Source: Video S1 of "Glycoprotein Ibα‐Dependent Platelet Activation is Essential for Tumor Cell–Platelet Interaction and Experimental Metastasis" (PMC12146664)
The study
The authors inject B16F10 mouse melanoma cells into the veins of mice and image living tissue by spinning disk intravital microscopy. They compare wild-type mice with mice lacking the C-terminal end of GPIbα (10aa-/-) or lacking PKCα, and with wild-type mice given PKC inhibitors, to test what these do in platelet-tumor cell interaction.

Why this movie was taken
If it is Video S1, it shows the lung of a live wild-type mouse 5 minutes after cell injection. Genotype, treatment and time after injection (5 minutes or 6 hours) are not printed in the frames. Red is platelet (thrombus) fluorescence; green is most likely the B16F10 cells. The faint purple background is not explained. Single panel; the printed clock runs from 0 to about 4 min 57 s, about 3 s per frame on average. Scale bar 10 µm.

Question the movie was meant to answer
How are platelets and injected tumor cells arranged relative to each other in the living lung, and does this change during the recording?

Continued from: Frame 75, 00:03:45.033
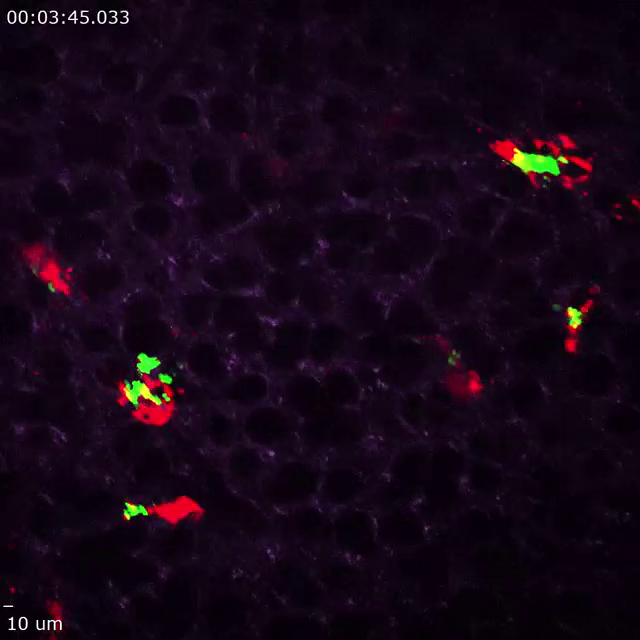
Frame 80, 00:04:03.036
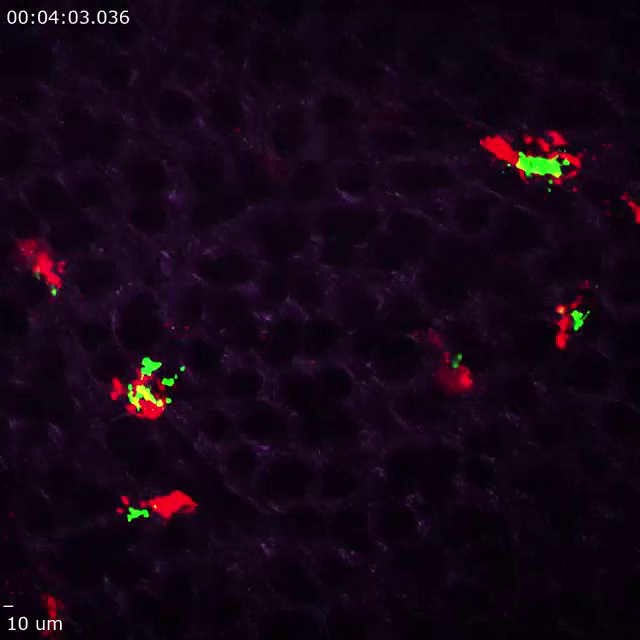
The tumor-platelet groups remain arrested through about two more breathing-related swings in 18 seconds, with no detachment, arrival or net growth. Platelets and tumor pieces shift oppositely by 3:48, swing back by 3:51, stay there through 3:57, pass through an intermediate position at 4:00, and are offset again at 4:03.

The small tumor pieces that dimmed at 3:45 brighten again within seconds, and the one in the group next to the rightmost dims once more at 4:00, when the arrangement again resembles 3:45. That repeat supports the optical-slice reading over cell loss. The fragmented group's platelet gaps are open at 3:57 and 4:00 and mostly closed at 4:03.

At the lower-left pair, the tumor piece stands clear of the main mass at 3:51 and 3:57, when the labels are offset. At 4:00, when platelets, tumor pieces and septa lie closest to the same end of the swing, it covers the small patches and meets the main mass. A tumor cell held between platelets is therefore the likelier arrangement.

The lone platelet mass in the lower-left corner is by now a blunt stump at the edge of the field, with about a fifth of the signal it had near 2:20. Platelet loss, sliding along the vessel and a change of focus all remain possible.

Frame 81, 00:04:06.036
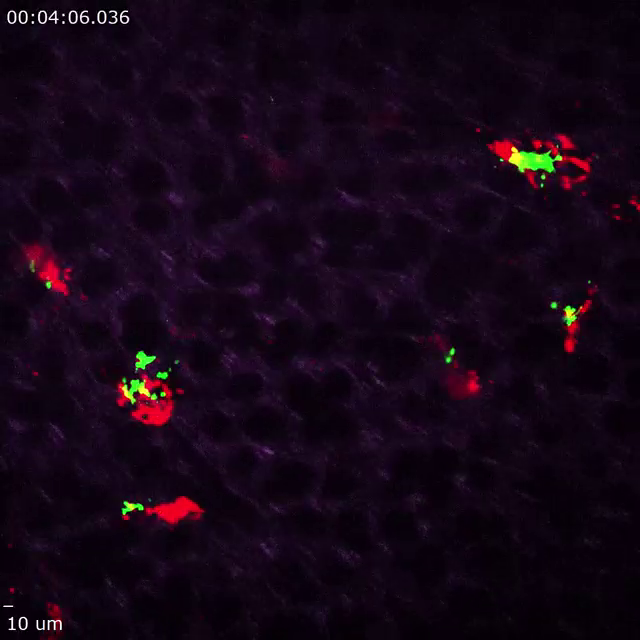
The tumor-platelet groups remain arrested, with no arrival, detachment or net platelet growth, as one more breathing-related swing changes their apparent contacts. Platelet masses shift together by roughly 6 to 9 µm and tumor pieces shift a similar distance the opposite way, while the alveolar walls move only a few micrometres, with the platelets.

The lower-left tumor piece again covers the small platelet patches and stands clear of the main mass, as at 3:51 and 3:57, when the labels were offset in the same way. In the fragmented group, overlap falls and a gap opens in the aggregate, yet the outlying tumor pieces nearly keep their spacing. They are probably held in the same stretch of tissue, as parts of one cell or as trapped fragments.

The rightmost group's separate dot and the second piece along the far-left platelet mass come clear of the platelets again, and the right-margin streak slides outward beside its dots. These pieces are uncovered by the swing, so they are evidence of neither fragmentation nor thrombus breakup.

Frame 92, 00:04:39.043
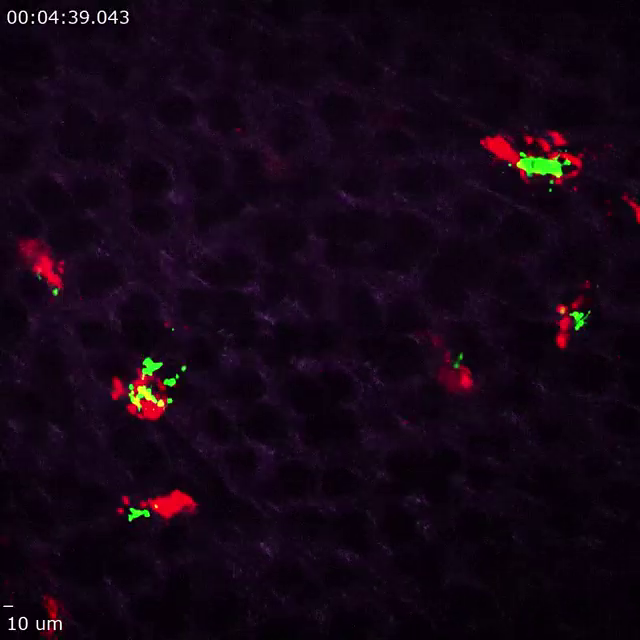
The tumor-platelet groups remain arrested for another 33 seconds, with no detachment, confirmed arrival or net platelet growth. The offset flips within 3 seconds at 4:09, platelets by about 6 µm and tumor pieces by about 9 µm the opposite way, eases through near-alignment by 4:15, and swings back by 4:27. There the groups nearly reproduce the 4:06 arrangement, down to the small gaps in the fragmented group's aggregate, before shifting oppositely again at 4:39, by roughly 6 to 10 µm each. A thrombus that was remodelling or shedding platelets would be unlikely to return so precisely, so the tumor-bearing aggregates look settled on this timescale.

At 4:39 one end of the large tumor body again sits inside the platelet loop, and the lower-left tumor piece lies near the gap between its platelets. The fragmented group's edge patch again stands apart from the main aggregate, as in other frames with this offset. The tiny dot above that group has flickered in and out since early in the recording and is about equally bright in every channel, so it is more likely an autofluorescent spot than a tumor fragment.

The lone corner mass, by contrast, does not return: only a short stump remains in view.

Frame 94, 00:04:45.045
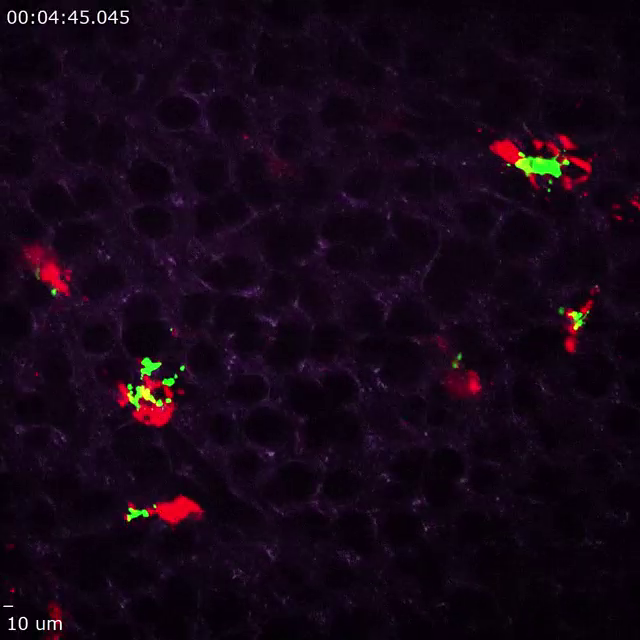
The tumor-platelet groups remain arrested, with no detachment or net platelet growth, as one more breathing-related swing passes. By 4:42 platelet masses shift together by roughly 6 to 10 µm while tumor pieces shift several micrometres the opposite way; by 4:45 the tumor pieces and septa have followed and the platelets have stayed, so all three lie at the same end of the swing. That fits each label catching its own breathing phase.

At 4:45 the septa become crisp and outline many rounded alveoli, probably because that exposure caught a stiller or better-focused lung. This frame therefore gives one of the best views of the true fit. The lower-left tumor piece touches the small platelet patches at one end and meets the tip of the main mass at the other, the fragmented tumor pieces overlap the platelet aggregate beside its gap, and the large tumor body lies between one platelet mass and the platelet loop. Platelets thus appear to flank tumor cells on more than one side, though binding is not shown.

The tiny dot above the fragmented group fades at 4:42 and returns at the same place. It shines in every channel, so it is probably an autofluorescent spot rather than a tumor fragment.

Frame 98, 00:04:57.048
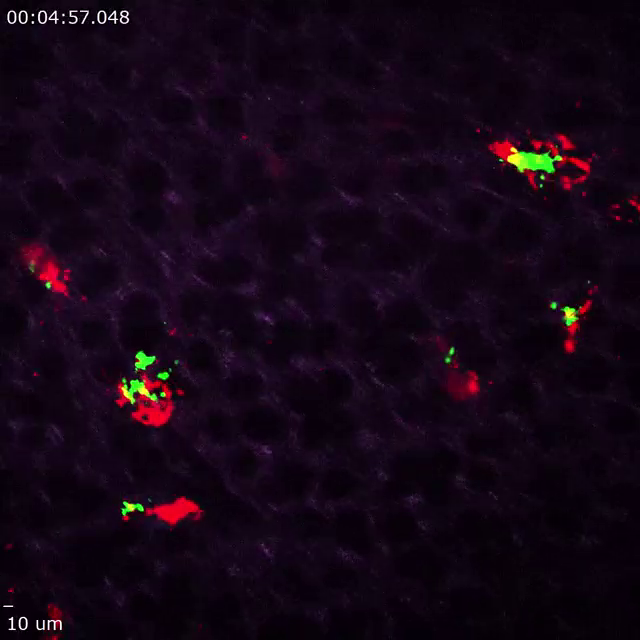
The tumor-platelet groups remain arrested to the end of the recording, with no detachment, confirmed arrival or net platelet growth. From 4:48 to 4:54 the tumor pieces look broader and more joined; by 4:57 the small separate pieces and the crisp platelet dots and loop have returned. Sideways shifts are only a few micrometres until the last step, when mainly the tumor pieces move, so a change of depth best explains this reversible detail. The fragmented group's aggregate shows more holes at 4:57, fitting another slice through a loosely packed thrombus.

The lone platelet mass in the lower-left corner is the one lasting exception. Its tip now lies some 25 to 30 µm from where it began and about nine-tenths of its signal in view is gone, while neighbouring septa have stayed within a micrometre or so. Part of that loss came with the early focus shift; the later part could be platelet loss, sliding along the vessel, or a vessel leaving the plane.

Over five minutes, then, platelets and tumor cells share the same sites in a stable arrangement. The persistent pairing supports lasting association, though it does not prove binding. Assembly probably came mostly before recording; one movie cannot show what GPIbα or PKCα contributes.

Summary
Six groups of probable B16F10 tumor cells and platelets stay lodged in the living lung from 0:00 to 4:57. The largest tumor body is about 50 by 20 µm, so it probably fills a vessel wider than a capillary; smaller pieces may sit in the capillaries of the alveolar walls. In other work, melanoma cells arrest in mouse lung within minutes, often as aggregates in larger vessels, and platelet GPIIb promotes this [PMC5333841]. Here the aggregates are already present at 0:00. No group detaches or travels, and no tumor cell is confirmed to arrive.

The main motion is a repeated, field-wide swing of up to about 11 µm, in which platelets and tumor pieces often move oppositely, for example at 0:51, 2:30 and 3:36 to 3:39. Separate thrombi would not let go and rebind together, so breathing sampled at different moments by each label explains this best. At 3:45 tumor cells, platelets and septa shift together, as anchored cells should. Once the swing is allowed for, the aggregates and tumor pieces keep their shapes and spacing; the remaining flicker fits changing optical depth.

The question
The movie answers this partly. Tumor cells and platelets share sites throughout: platelets lie at both ends of the largest tumor body, overlap the fragmented group, and sit beside or partly over the smaller pieces. The most reliable frames are those where platelets, tumor cells and septa all lie at the same end of the swing, such as 1:48, 3:03 and 4:45. They agree: the lower-left tumor piece touches platelet patches on one side and meets the main platelet mass on the other. Two platelet masses, in the lower-left corner and at the right margin, have no visible tumor partner. Binding remains unproven. No tumor-bearing aggregate grows; in another movie of the series platelet area rises many-fold within six minutes, so growth on that scale would have shown here. Slow platelet exchange could still be missed. Genotype, treatment and time after injection are unstated, so GPIbα and PKCα effects cannot be judged.

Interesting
The lone platelet mass in the lower-left corner retreats toward the edge of the field by some 25 to 30 µm and loses about nine-tenths of its signal in view, while nearby septa and the tumor-bearing aggregates stay put. Part of the loss comes with a focus shift near 0:24; most of the rest falls after 2:30. A thrombus without a tumor cell might be less stable, but sliding along the vessel or an oblique vessel leaving the plane could look the same. Confidence is low. Gated z-stacks over a wider field would decide.

Platelets form an open loop beside the large tumor body, present in every breathing phase once focus allows. They may line a vessel or coat an unseen part of the cell. The loop is clear; its meaning is uncertain. Endothelial and fibrin labels could distinguish these.

Tumor pieces smaller than a cell keep nearly the same spacing in the fragmented group. They may be lobes of one deformed cell or fragments trapped in the thrombus. Confidence in either is low. Membrane and nuclear labels imaged in three dimensions would show whether they connect.

Tiny platelet specks away from the groups all appear around 0:24, with the focus shift, so they were probably present from the start rather than newly caught.

